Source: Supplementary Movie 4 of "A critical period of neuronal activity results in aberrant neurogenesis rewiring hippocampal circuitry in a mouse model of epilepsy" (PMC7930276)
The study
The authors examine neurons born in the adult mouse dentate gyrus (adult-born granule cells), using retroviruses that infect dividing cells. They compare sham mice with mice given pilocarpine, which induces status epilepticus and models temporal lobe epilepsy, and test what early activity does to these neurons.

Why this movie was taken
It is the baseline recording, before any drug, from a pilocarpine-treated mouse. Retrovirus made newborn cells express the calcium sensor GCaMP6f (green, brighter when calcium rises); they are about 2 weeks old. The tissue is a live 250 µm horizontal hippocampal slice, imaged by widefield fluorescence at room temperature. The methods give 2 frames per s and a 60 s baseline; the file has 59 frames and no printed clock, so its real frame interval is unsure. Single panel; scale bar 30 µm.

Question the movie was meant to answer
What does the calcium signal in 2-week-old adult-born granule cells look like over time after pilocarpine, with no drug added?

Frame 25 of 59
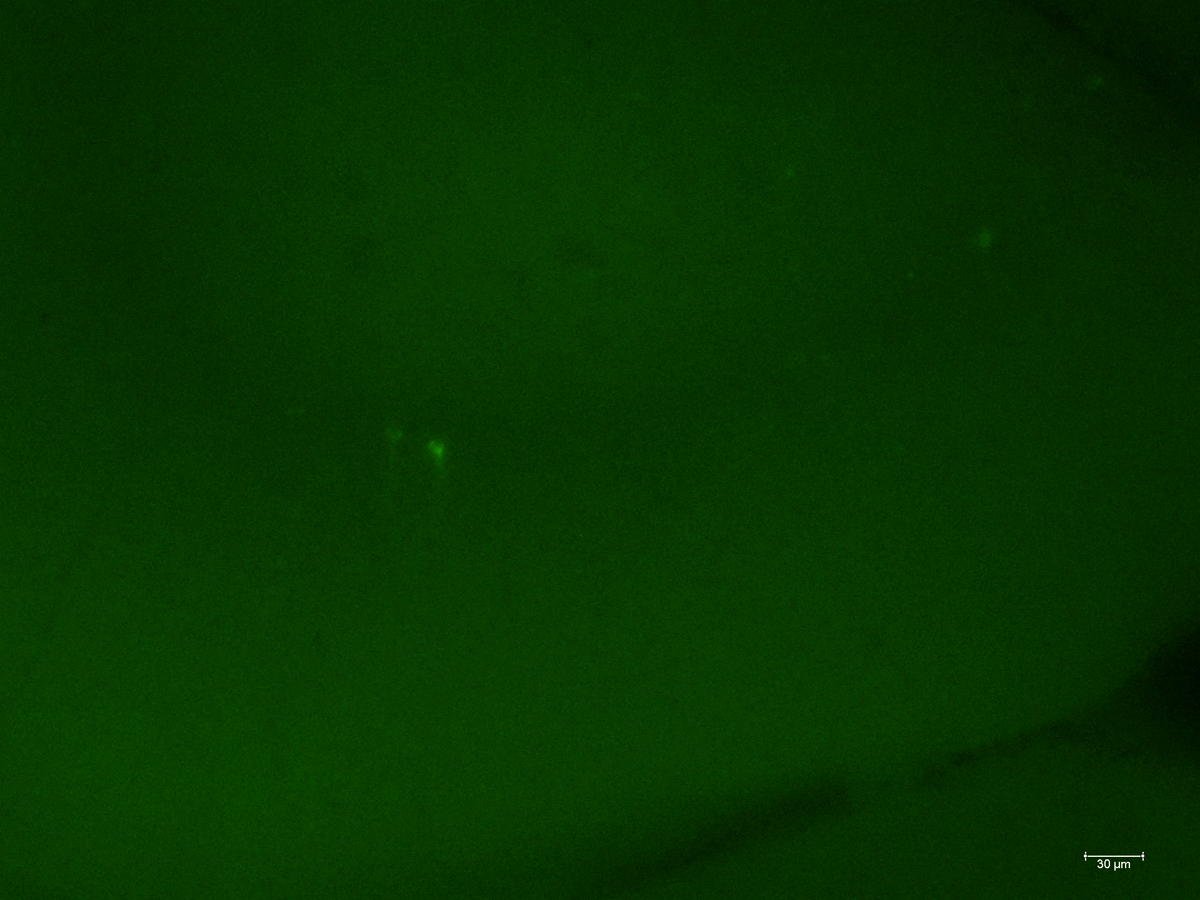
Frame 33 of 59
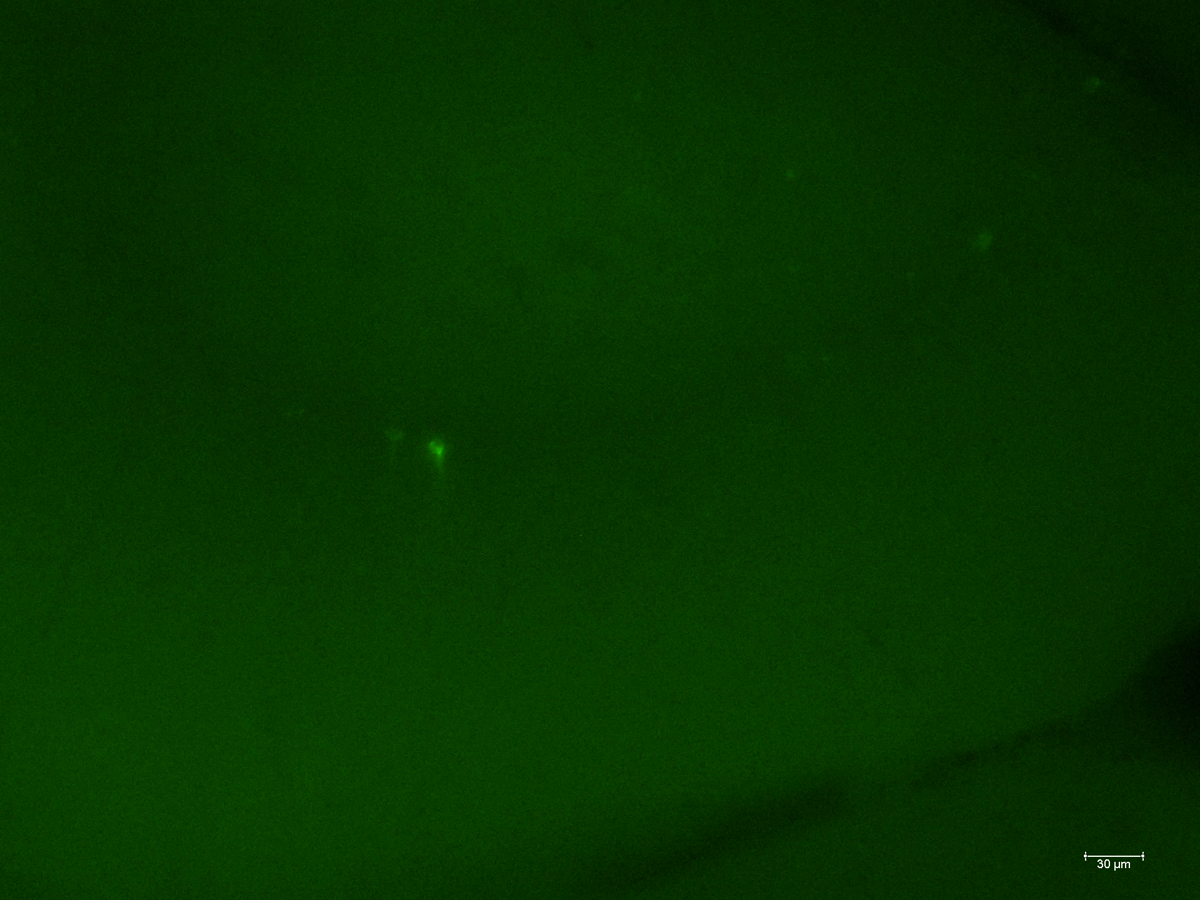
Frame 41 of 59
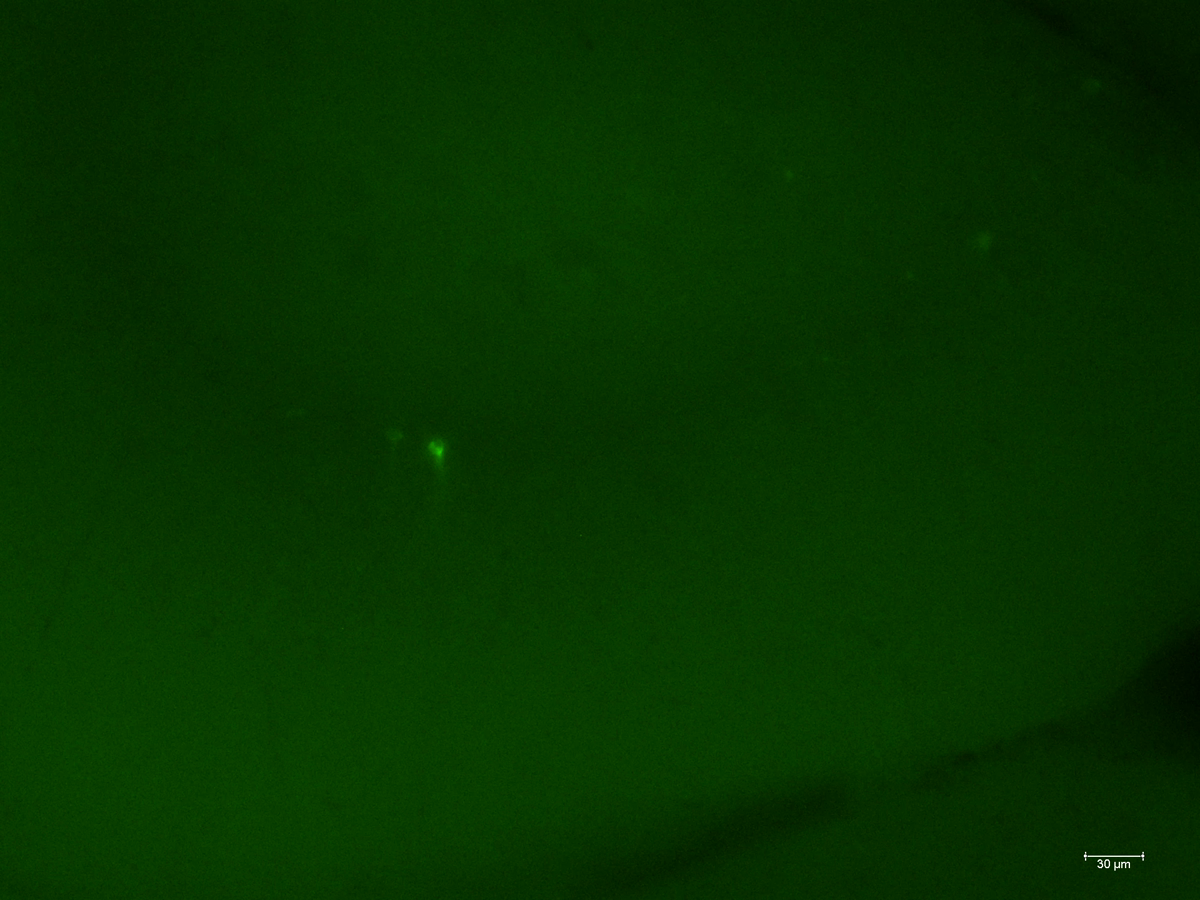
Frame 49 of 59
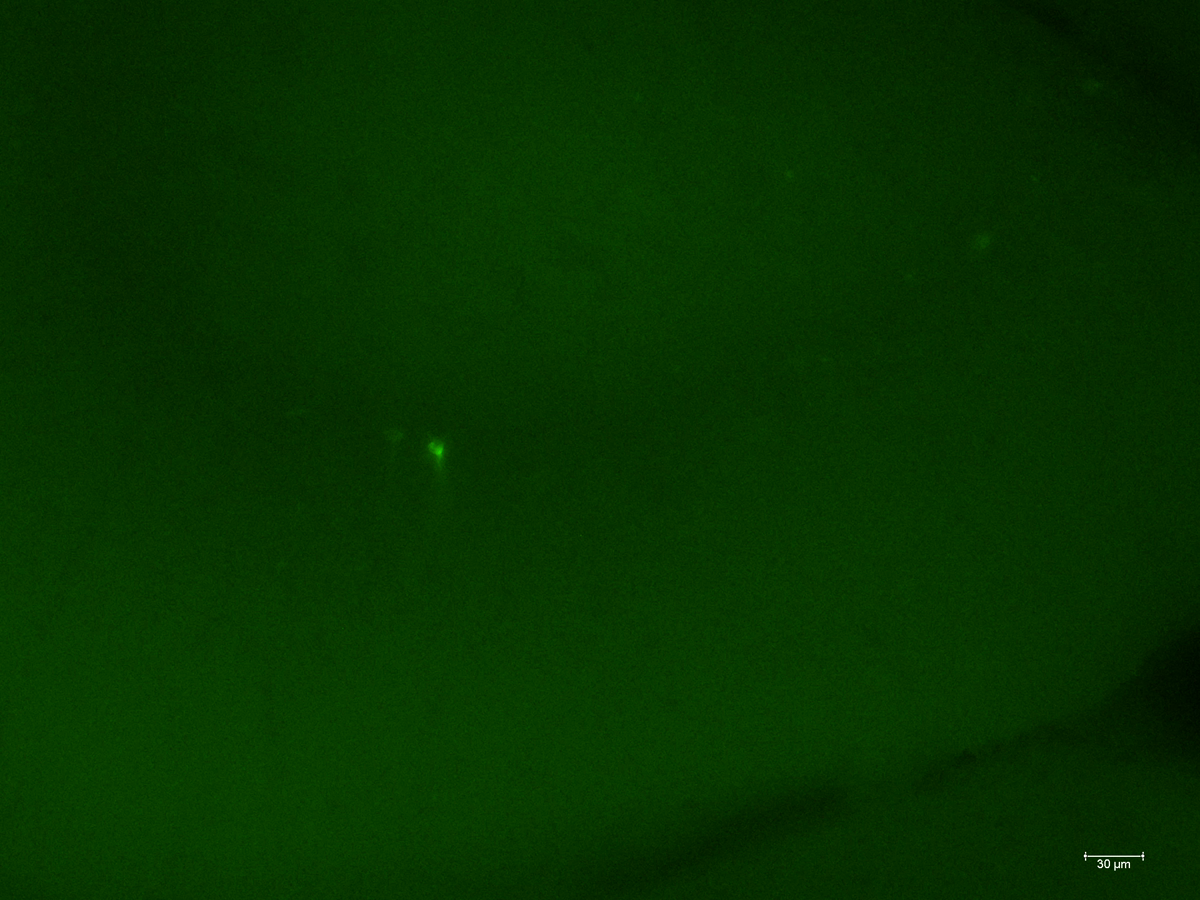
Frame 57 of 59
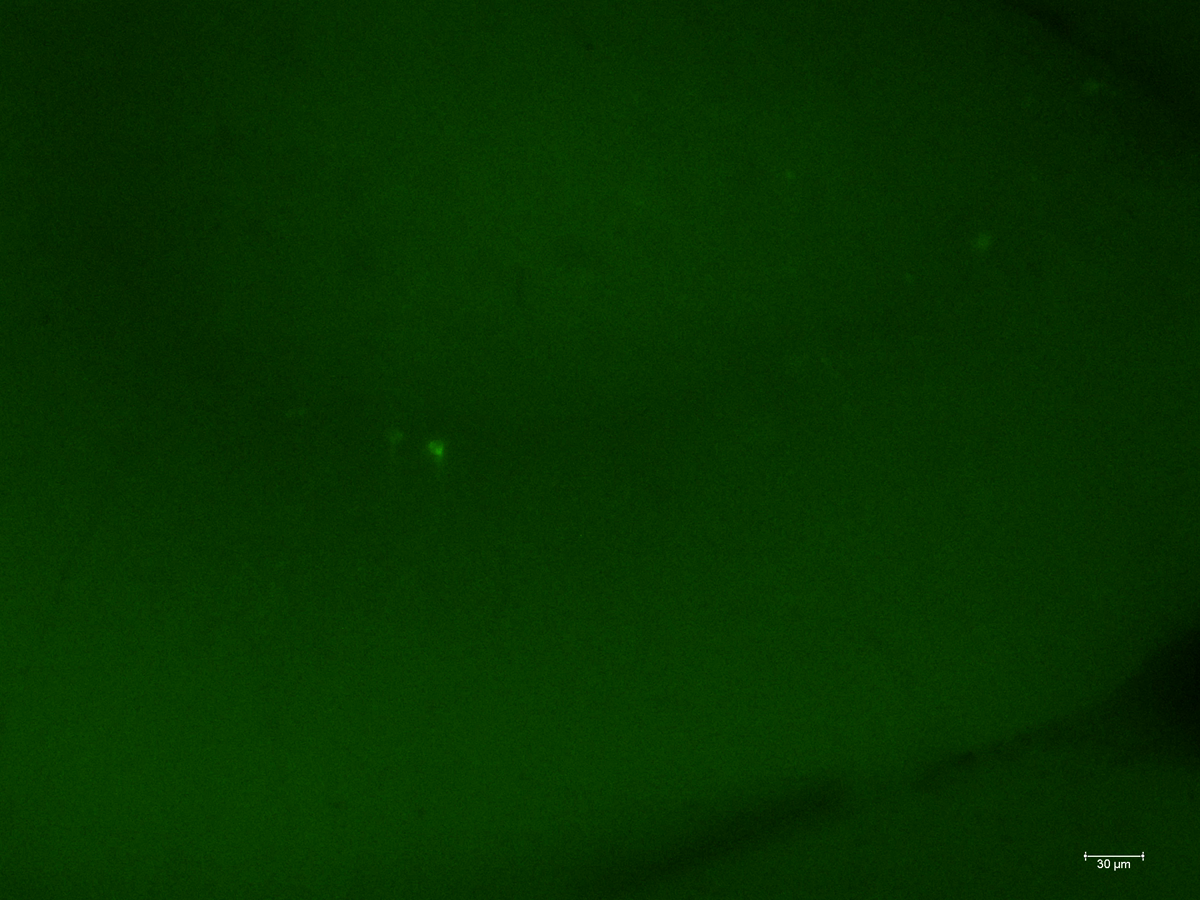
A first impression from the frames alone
A 2-week-old granule cell enters a long calcium plateau instead of repeating its earlier decaying transient. Seen: the cell loses its first signal within a few frames, is nearly invisible in frames 9-22, then brightens and stays high from about frame 28 to 55 with a nearly flat top. The plateau lasts about 13.5 s at 2 frames per second, or about 27 s if the file spans 60 s. Established: GCaMP6f decay is much shorter than this, and T-type calcium channels mostly inactivate within tens of milliseconds. Inference: continuing entry or store release holds the level, and the cell may have two response modes, brief firing and a self-sustaining depolarized state (persistent inward current, L-type channels, slow NMDA or depolarizing GABA drive). Such a mode would carry far more calcium than spikes alone at an age when calcium influences survival and growth. Sensor saturation could flatten the top but cannot create the duration. Stress in one cell remains possible.

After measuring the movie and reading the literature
Young neuron's long calcium plateau, already described
One young neuron in this movie really does switch from a brief calcium flash to a long, high calcium plateau, but the paper itself already describes and plots both brief and sustained events and links them to GABA.

The decisive tests of cause, a drug or a voltage record during the event, do not exist for this movie. What follows is one event in one cell.

Newborn granule cells are depolarised by GABA, so their calcium can follow GABA as well as spikes. The first reader saw one such cell, about two weeks old in a slice from a pilocarpine-treated mouse, give a brief signal and then a long plateau, and proposed two response modes.

The observation holds. The cell falls from 32 to a rest of 4 within about eight frames, stays there to frame 22, then rises to a flat top of 63.0 +/- 1.2 and declines from frame 56. It stays above 80% of maximum for 23 frames. The top is not clipped in the file, the labelled neighbour stays almost flat, drift and sharpness show no break at the plateau's edges, and the pale centre of the soma does not fill. Two details were missed: a near-collapse during the onset, at frame 26, and a one-frame dip at frame 52, both in soma and process.

The plateau ends with a time constant of about 4.5 frames, so a single decaying calcium load cannot hold the level for 23 frames; some continuing supply is needed. The end is slower than the decay of short transients (about 1.9 frames), which allows sensor saturation or a fading drive.

It does not repeat: 0 of 5 other movies show it. The same cell rests in Movie 5 and fires two short transients in Movie 6. Sham Movie 1 has a cell above half maximum for 7 frames. Sham Movie 2, with GABA, has a cell that steps up and stays up, though a focus change is not excluded there.

The finding is in the source paper. The authors report two forms of event, one sustained for many seconds and 'reminiscent of a tonic GABA signal', and cite this movie for a raised, sustained pilocarpine baseline. Long flat steps are plotted in Figs 5b, 5g, 6i, S8c and S9b,c. Their drug tests on other cells favour GABA-A receptors over sodium spikes or ionotropic glutamate, which weakens the slow-NMDA version of the first reader's idea. Reviewers raised phasic synaptic GABA and other calcium sources.

My best reading is GABA-A-driven sustained entry, perhaps fused phasic events; the frame rate cannot tell tonic from phasic. A self-sustaining intrinsic state is possible but unsupported. The plateau lasts roughly 10-25 s because the frame interval is unsure. Interest is low: the biology is already reported here.

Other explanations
(1) A dense run of ordinary transients that fuse (spikes or phasic synaptic GABA): a form of the best explanation rather than a separate cause; about half of that 60%. For: stepwise onset, dips at frames 26 and 52, two summing transients in Movie 6. Against: the top is flat to 1.2 in 63 between dips. Sampling at 1-2 frames per s cannot decide; untested.
(2) Intrinsic self-sustaining depolarised state (persistent inward or L-type current, slow NMDA), the first reader's second mode: about 15%. For: abrupt rise, flat top. Against: near-collapse at frame 26; AP5/DNQX without significant effect in the paper's cells. Not tested here.
(3) Store release or store-operated entry: about 10%. For: the authors leave stores open for bicuculline-resistant events. Against: soma and process dip together. Not tested.
(4) Damage or dying cell: about 7%. For: a single cell; slow offset; slow drift. Against: signal falls from frame 56; the centre does not fill; in Movie 6 the same cell is at rest and fires normal transients. That last point counts only if Movie 6 is later, which numbering and drift suggest but do not prove.
(5) Focus, display or compression artefact: under 2%.
(6) Sensor saturation may flatten the top and may explain the slower offset (0.78-0.83 per frame against 0.52-0.62 early in the first transient); it cannot make the duration. Untested.
The remainder is unassigned.

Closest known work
PMC7930276 (source, opened): nearest. Same two waveforms, age, model and this very movie, with pharmacology in other cells. Left as new: only the description of this event's stepwise onset and two dips.
PMC7084234 (opened at passages): very immature granule cells of adult rat; membrane oscillations let calcium in, with T-type and BK channels and modulation by GABA. Same: GABA and voltage set calcium in newborn cells. Differs: patch clamp and dye, rat, no seconds-long plateau in the passages read.
PMC7326496 (opened at passages): newborn granule cells get slow spillover GABA currents from parvalbumin cells. Same: a possible source of slow drive. Differs: currents, no calcium plateau, no epilepsy.
PMC11974363 and PMC3924035: seen in search only, not opened.

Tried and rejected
Rejected by measurement: clipping, focus jump, whole-field change, duplicated frames, shared event with the neighbour, nuclear filling. Dropped from the first version: the claim that the plateau 'must' be renewed continually as shown by frame 26. That drop precedes the flat top, and the plateau's end decays more slowly (about 4.5 frames) than short transients, which goes against it. Order of Movies 5, 4, 6 from drift: lower-edge offsets 3.9 to 3.2, 1.7 to -0.5, 0.1 to -0.3 px would place Movie 5 before this 'baseline' movie; a slice can shift when drug is added, so this is a lead only. Literature searches found no separate report of such a plateau. Cannot be run here: drug test during the event, voltage recording, true timestamps.

